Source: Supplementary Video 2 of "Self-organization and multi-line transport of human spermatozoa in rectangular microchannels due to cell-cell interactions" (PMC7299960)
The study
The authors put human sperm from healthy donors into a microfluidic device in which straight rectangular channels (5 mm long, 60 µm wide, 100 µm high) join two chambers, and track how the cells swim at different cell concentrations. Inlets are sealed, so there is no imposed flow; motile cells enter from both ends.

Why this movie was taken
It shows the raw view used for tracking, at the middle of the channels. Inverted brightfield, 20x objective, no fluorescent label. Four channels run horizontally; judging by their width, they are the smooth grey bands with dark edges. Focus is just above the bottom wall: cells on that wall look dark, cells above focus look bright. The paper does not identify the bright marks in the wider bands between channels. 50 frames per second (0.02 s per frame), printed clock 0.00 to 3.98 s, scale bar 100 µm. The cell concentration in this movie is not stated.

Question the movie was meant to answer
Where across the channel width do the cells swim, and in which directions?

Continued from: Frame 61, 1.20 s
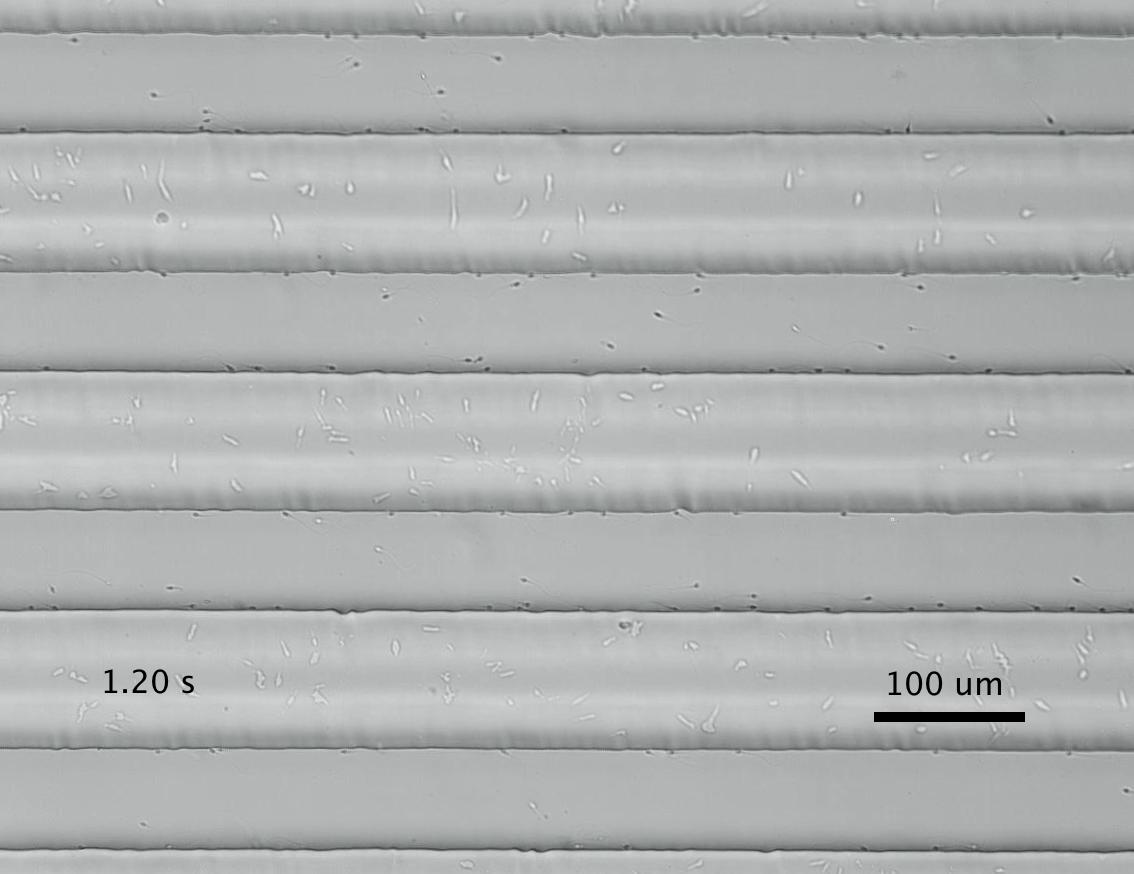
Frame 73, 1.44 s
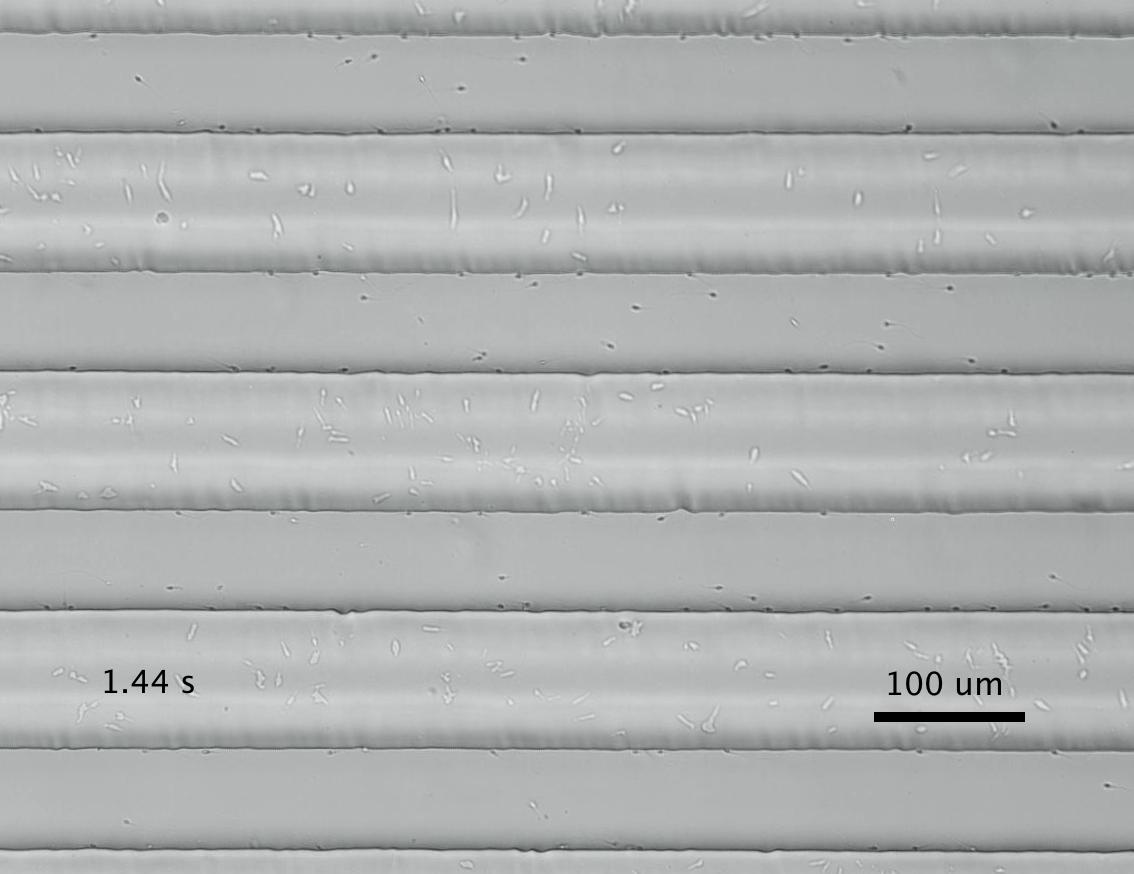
The sperm keep their wall lanes while the interior stays two-way, and approach angle remains a plausible source of the sorting. On the third channel's lower wall, two probable tracks advance rightward about 11–13 µm (roughly 50 µm/s). On the bottom channel's upper wall, one cell goes leftward at about 35 µm/s, while another stays put, probably attached or immotile.

In the second channel, three cells away from the walls swim leftward at about 60–85 µm/s. One about 10 µm inside the upper wall runs rightward at roughly 80 µm/s, so lane order does not extend that far in. These wall cells are slower than most interior cells, as extra drag in a corner would predict, but the sample is small.

In the top channel, a cell covers about 14 µm leftward and toward the upper wall. It remains nearly 30 µm away; if it arrives on this course, its heading already matches that lane, without needing chiral steering.

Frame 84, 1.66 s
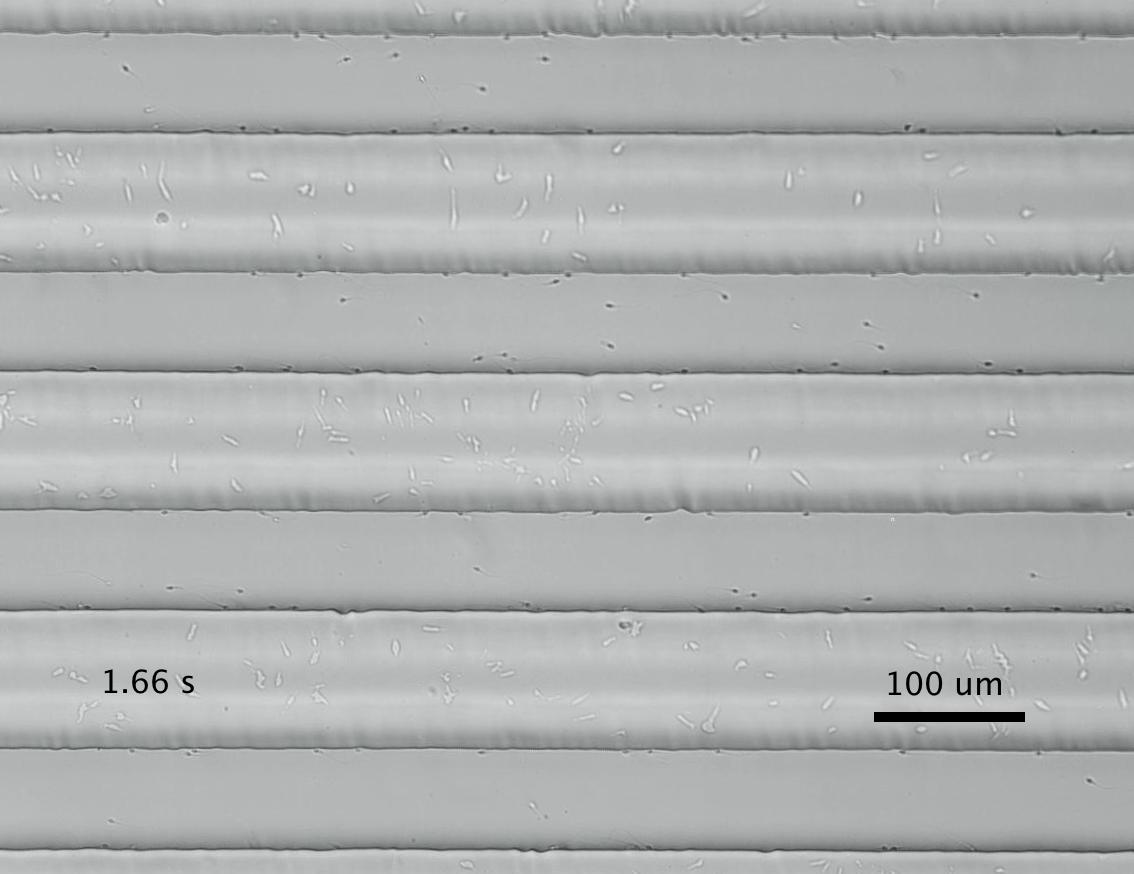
The sperm gain a recruit that fits the lanes. In the top channel, the rightward oblique swimmer that set out from nearer the upper wall reaches the lower wall, head against it and tail trailing back along the channel. Its rightward component survives contact, so it arrives already pointing the way that lane runs.

Other interior cells are angled toward the matching lane. In the top channel, the leftward recruit continues toward the upper wall at about 55–65 µm/s, now some 22 µm away. A third-channel interior cell also heads left and toward its upper wall, at about 75 µm/s. In the second channel, the fast rightward cell near the upper wall moves inward, toward the side where its direction is the rule.

Such headings could come from gentle rightward steering by a chiral beat, so approach angle and handedness may be one mechanism. Against the rule, a rightward cell about 5 µm inside the second channel's upper wall, probably the test cell, still defies that lane. On the bottom channel's upper wall, cells go left at 35–40 µm/s.

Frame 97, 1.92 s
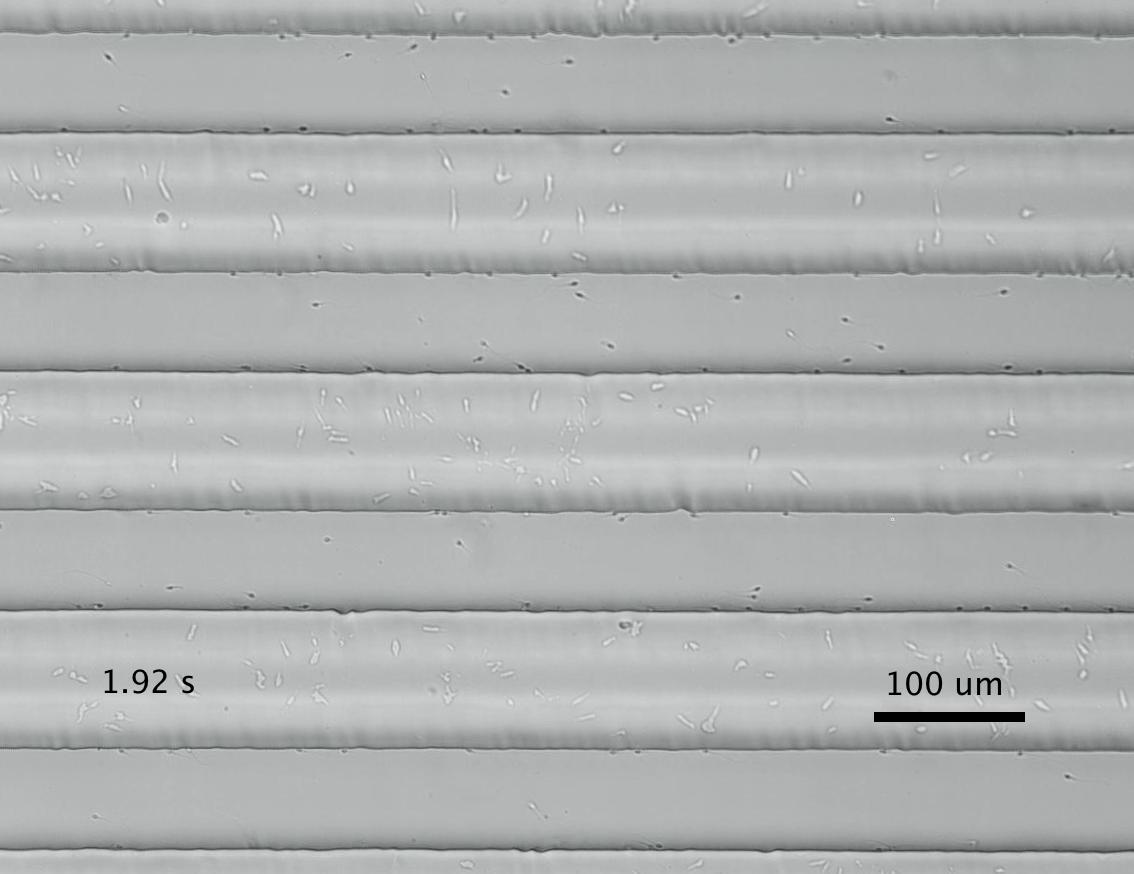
The sperm now show exchange at the walls, and both clearest cases fit the sorting. On the second channel's lower wall, a cell travelling obliquely right covers about 12–14 µm and appears to reach the corner, already heading with that lane. In the top channel, a cell that had stalled with its head at the lower wall, and had been passed there by a rightward wall cell, now swims off leftward and inward at about 50 µm/s. Its direction is against that lane. Lanes might therefore form partly by losing cells that go the wrong way, with rightward steering one possible cause; the passing neighbour may also have dislodged it.

The leftward recruits keep approaching upper walls, now about 15 µm away in the top channel and 20 µm in the third, at roughly 55 and 80 µm/s. But another top-channel cell angles rightward toward the upper wall, so approach direction is not strictly sorted. In the second channel, the probable test cell edges inward, still rightward, without having joined that wall's lane.

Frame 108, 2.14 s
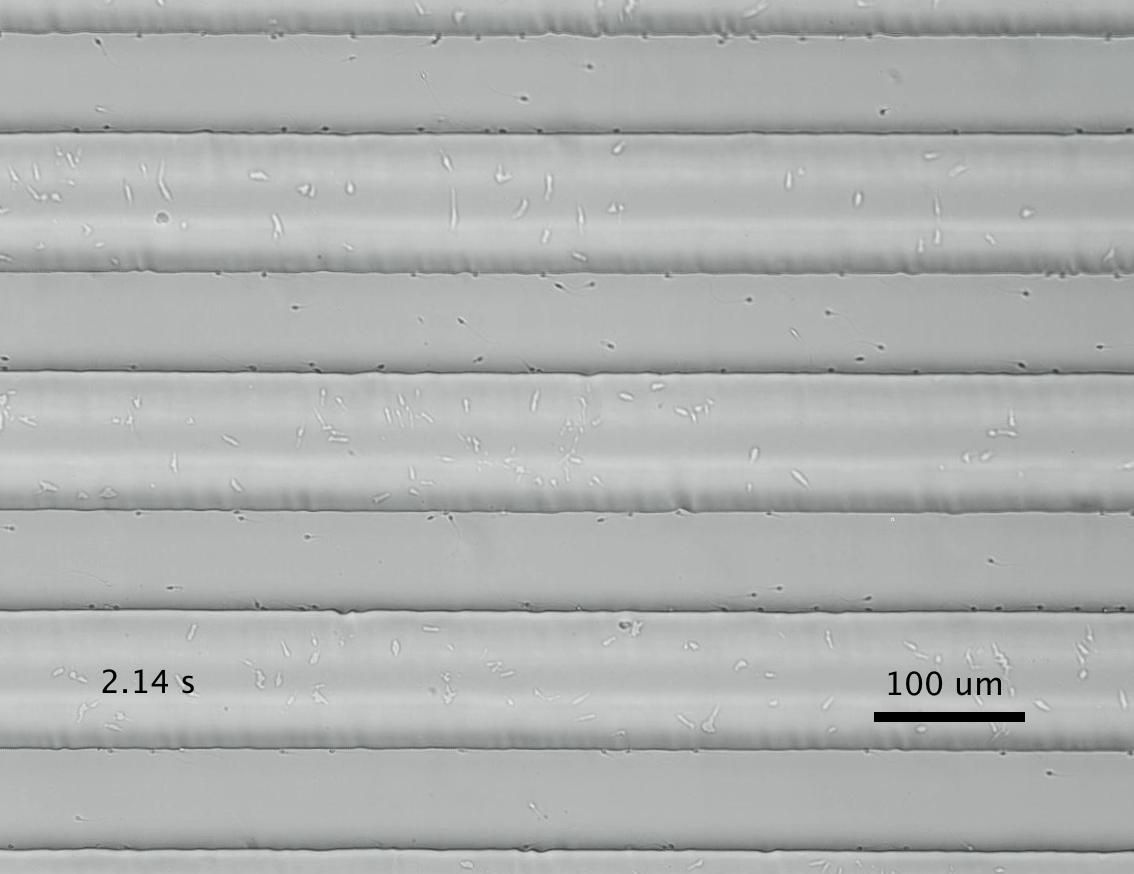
The sperm keep feeding the wall lanes, and three approaches fit the sorting. In the top channel, the leftward recruit closes to within about 5 µm of the upper wall at roughly 55 µm/s. On the third channel's lower wall, a cell angling right comes in from about 10 µm to near contact at about 35 µm/s. The third channel's leftward recruit does something more telling: its course steepens until it swims almost straight at the upper wall, covering about 16 µm wallward at roughly 75 µm/s and ending with its nose at the wall and its tail pointing into the channel.

That cell has bent steadily to its own right while crossing, the sense a shared chiral steering would give. Having met the wall nearly head-on, it must now turn one way or the other, which tests what sets lane direction.

The top channel's wall-leaver keeps moving left and inward at about 35 µm/s, now about 13 µm from the lower wall, so its departure is convincing. Elsewhere the established lanes persist, with two cells on the third channel's lower wall going right at about 45–55 µm/s.

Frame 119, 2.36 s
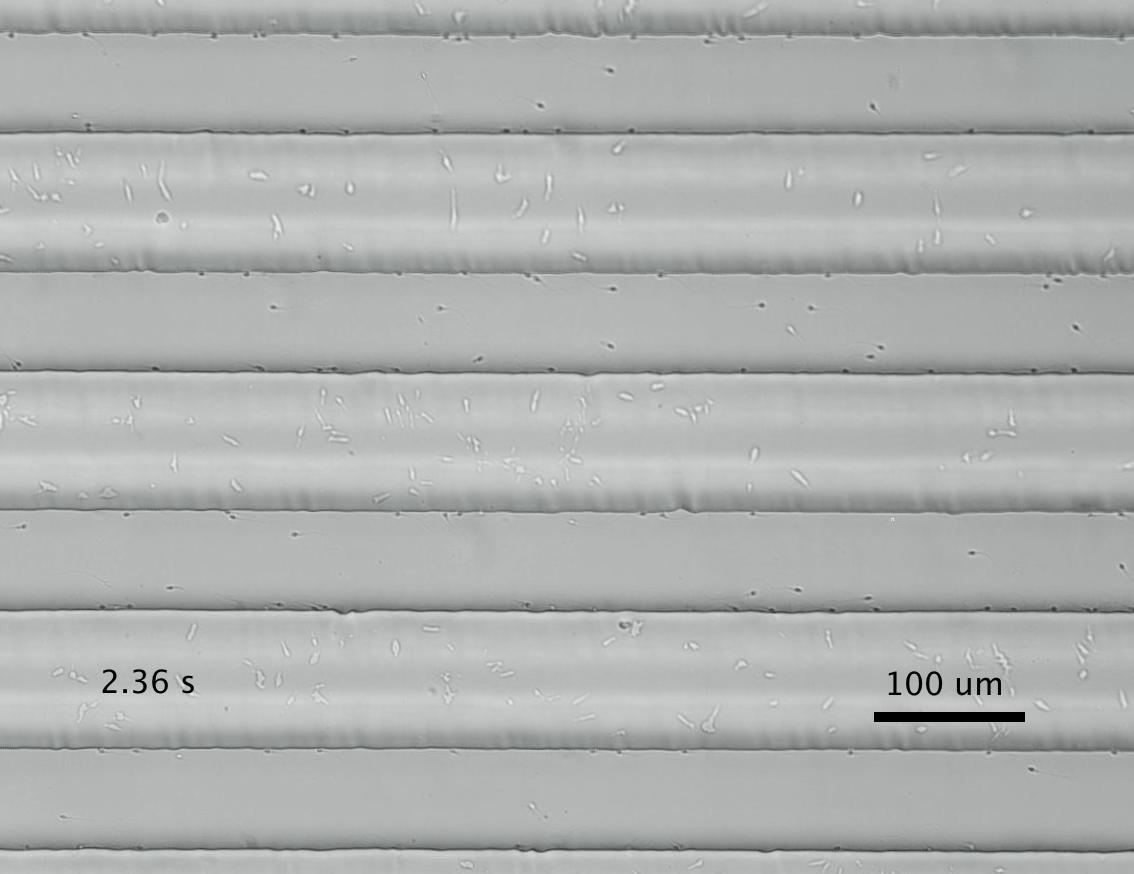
The sperm keep feeding the lanes, and most oblique swimmers I can follow still head toward the wall whose traffic matches their direction. Leftward cells in the second, third and bottom channels angle toward upper walls at roughly 55–75 µm/s, while the top channel's leftward recruit reaches its upper wall at a slant, its tail trailing into the channel. This consistency fits chiral steering or alignment set by earlier wall encounters.

The third channel's head-on arrival stays nosed into the upper wall, advancing only about 5 µm in this step while other wall cells pass it. A sperm pressed head-first into a wall thus makes little progress until contact and beating tip it along the surface.

There is an exception: in the top channel, one cell swims leftward and toward the lower wall, against that lane. The earlier wall-leaver continues left and inward, now about 17 µm away.

Inside the third channel's lower wall, one cell covers about 13 µm rightward while two others hardly move, probably tethered to the floor or weakly motile. A bright, out-of-focus head in the bottom channel has come about 4–5 µm off the upper wall.

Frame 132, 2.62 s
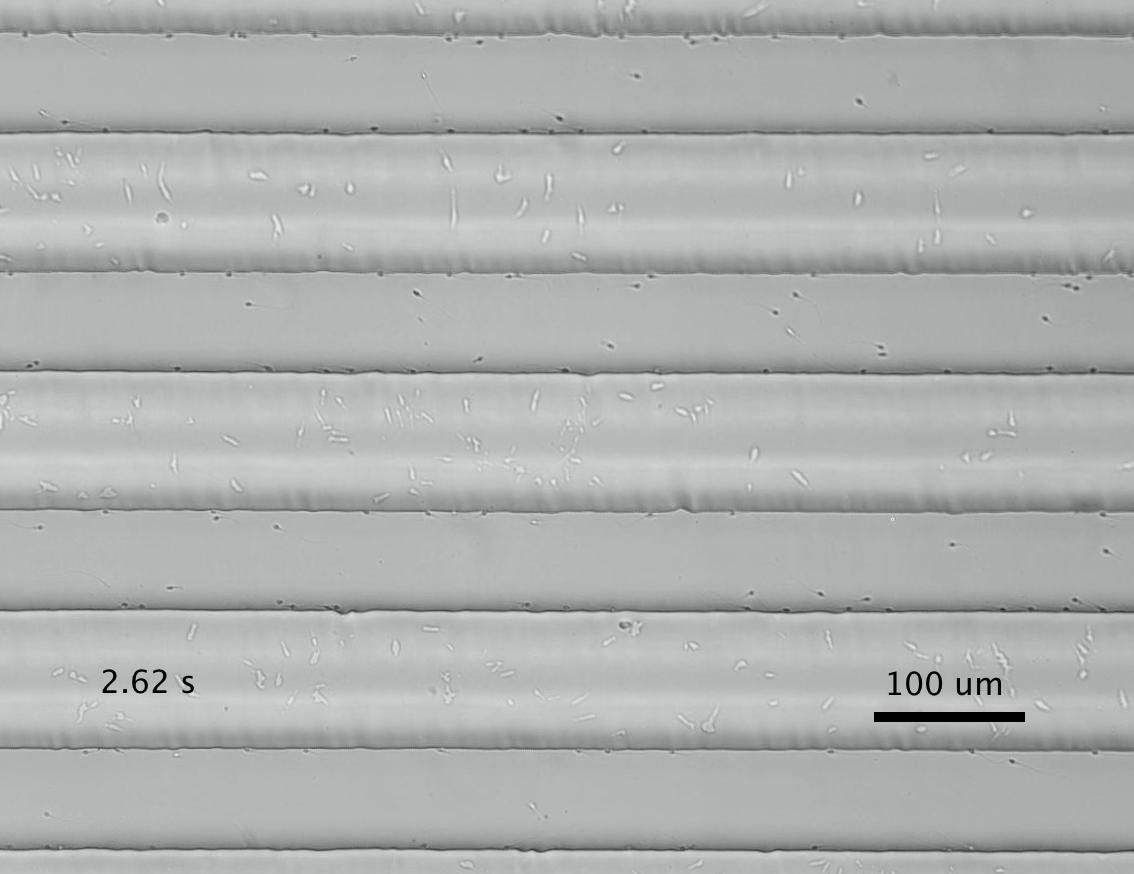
The sperm keep turning interior traffic into sorted wall traffic, and the third channel's head-on arrival now resolves. It tips leftward along the upper wall and sets off at about 45 µm/s, joining the lane. That last turn is to its own left, opposite to the rightward bend of its approach, so the final alignment came from wall contact acting on what was left of its leftward heading.

Of the oblique swimmers I can follow, about seven leftward cells in the lower three channels angle toward their upper walls at about 50–80 µm/s. One is roughly 7 µm from the bottom channel's wall, another roughly 10 µm from the third's. Rightward cells in the top and second channels angle toward lower walls. Random headings should not pair this way, and several of the longer tracks so far bend gently rightward, so a shared steering bias, probably from a chiral beat near the floor, gains weight.

The second channel's probable test cell remains an exception, rightward at about 50–60 µm/s some 8 µm inside the upper wall. In the bottom channel, the bright head stays a few micrometres off the upper wall without swimming away.

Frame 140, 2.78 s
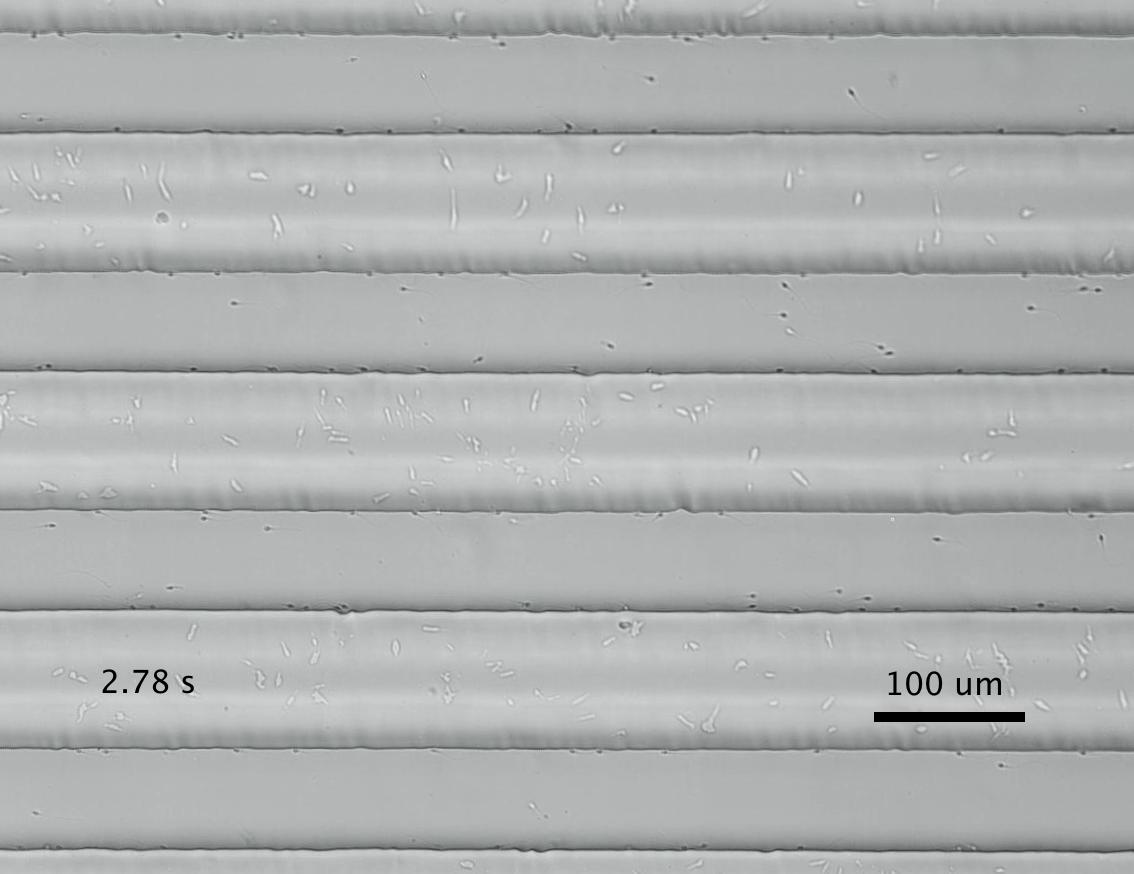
The sperm keep heading for the wall whose lane matches their direction, but arrival is not guaranteed. In the top channel, a rightward oblique swimmer goes from roughly 9 to 4 µm from the lower wall at about 50 µm/s, nearly completing an approach that fits the lane. Other leftward cells in the upper three channels still angle toward upper walls at about 50–70 µm/s.

By contrast, the third channel's nearest leftward recruit now runs almost parallel to its upper wall, still about 11 µm inside, at roughly 40 µm/s. The bottom channel's recruit also stops closing in, so I read both as nearer to joining than they were. Head swing adds a few micrometres of uncertainty, but a constant rightward turn alone would have kept bringing them in; wall interactions or uneven beating probably contribute.

The second channel's probable test cell still swims rightward near its upper wall at about 50 µm/s. On the third channel's lower wall, two cells go right at about 30 and 45 µm/s, the leader drawing ahead.

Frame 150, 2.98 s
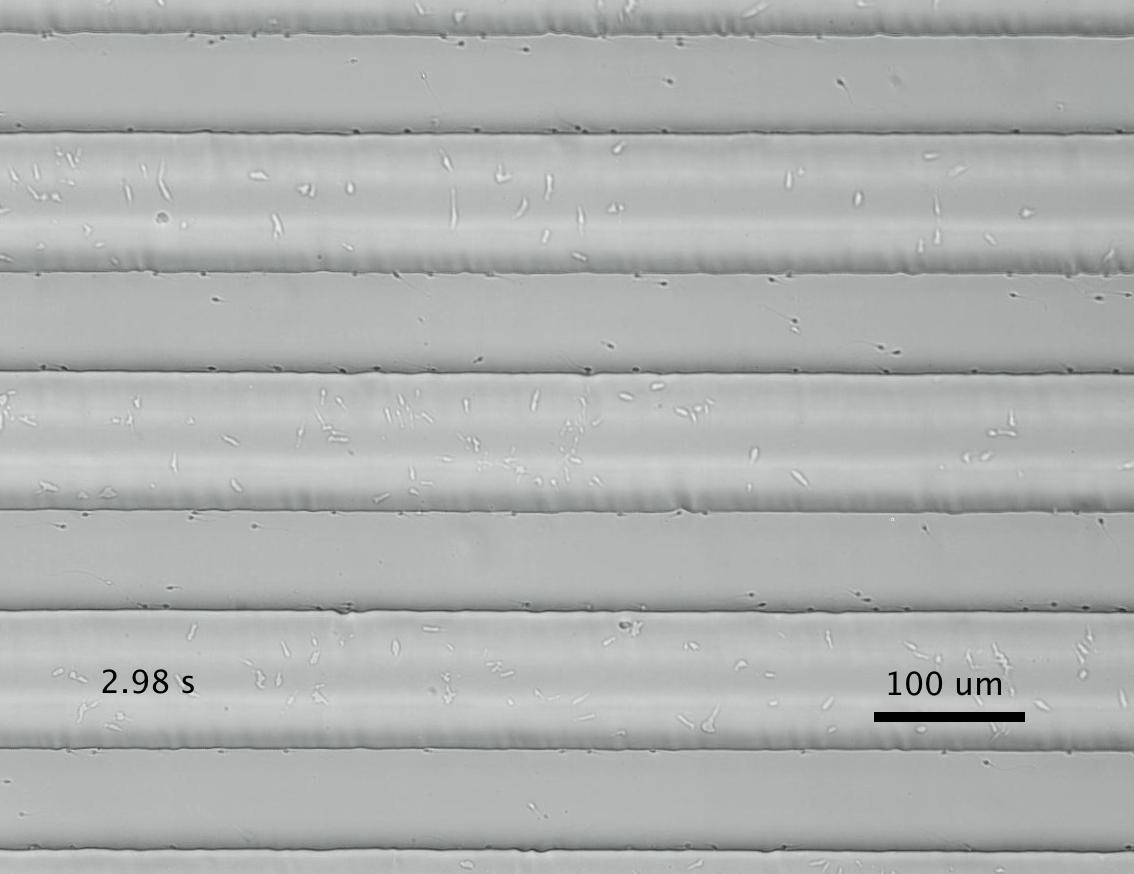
The sperm complete two arrivals that fit the lanes, so the sorting still appears to be fed by cells whose heading already matches. In the second channel, a leftward cell with its tail trailing toward the interior covers about 11 µm obliquely and appears to reach the upper wall. In the top channel, the rightward recruit seems to close its last few micrometres to the lower wall. Neither visibly reverses, consistent with contact tipping a head along the surface while preserving its forward component.

Other leftward cells keep angling toward upper walls at about 55–70 µm/s, but the third channel's stalled recruit runs on at about 40 µm/s with its distance to the wall almost unchanged.

The second channel's probable test cell continues rightward at about 50 µm/s past a leftward wall cell only a few micrometres away. Neither turns, so close passage need not align them; differing heights could also keep them apart. Established lanes persist at about 35–45 µm/s.

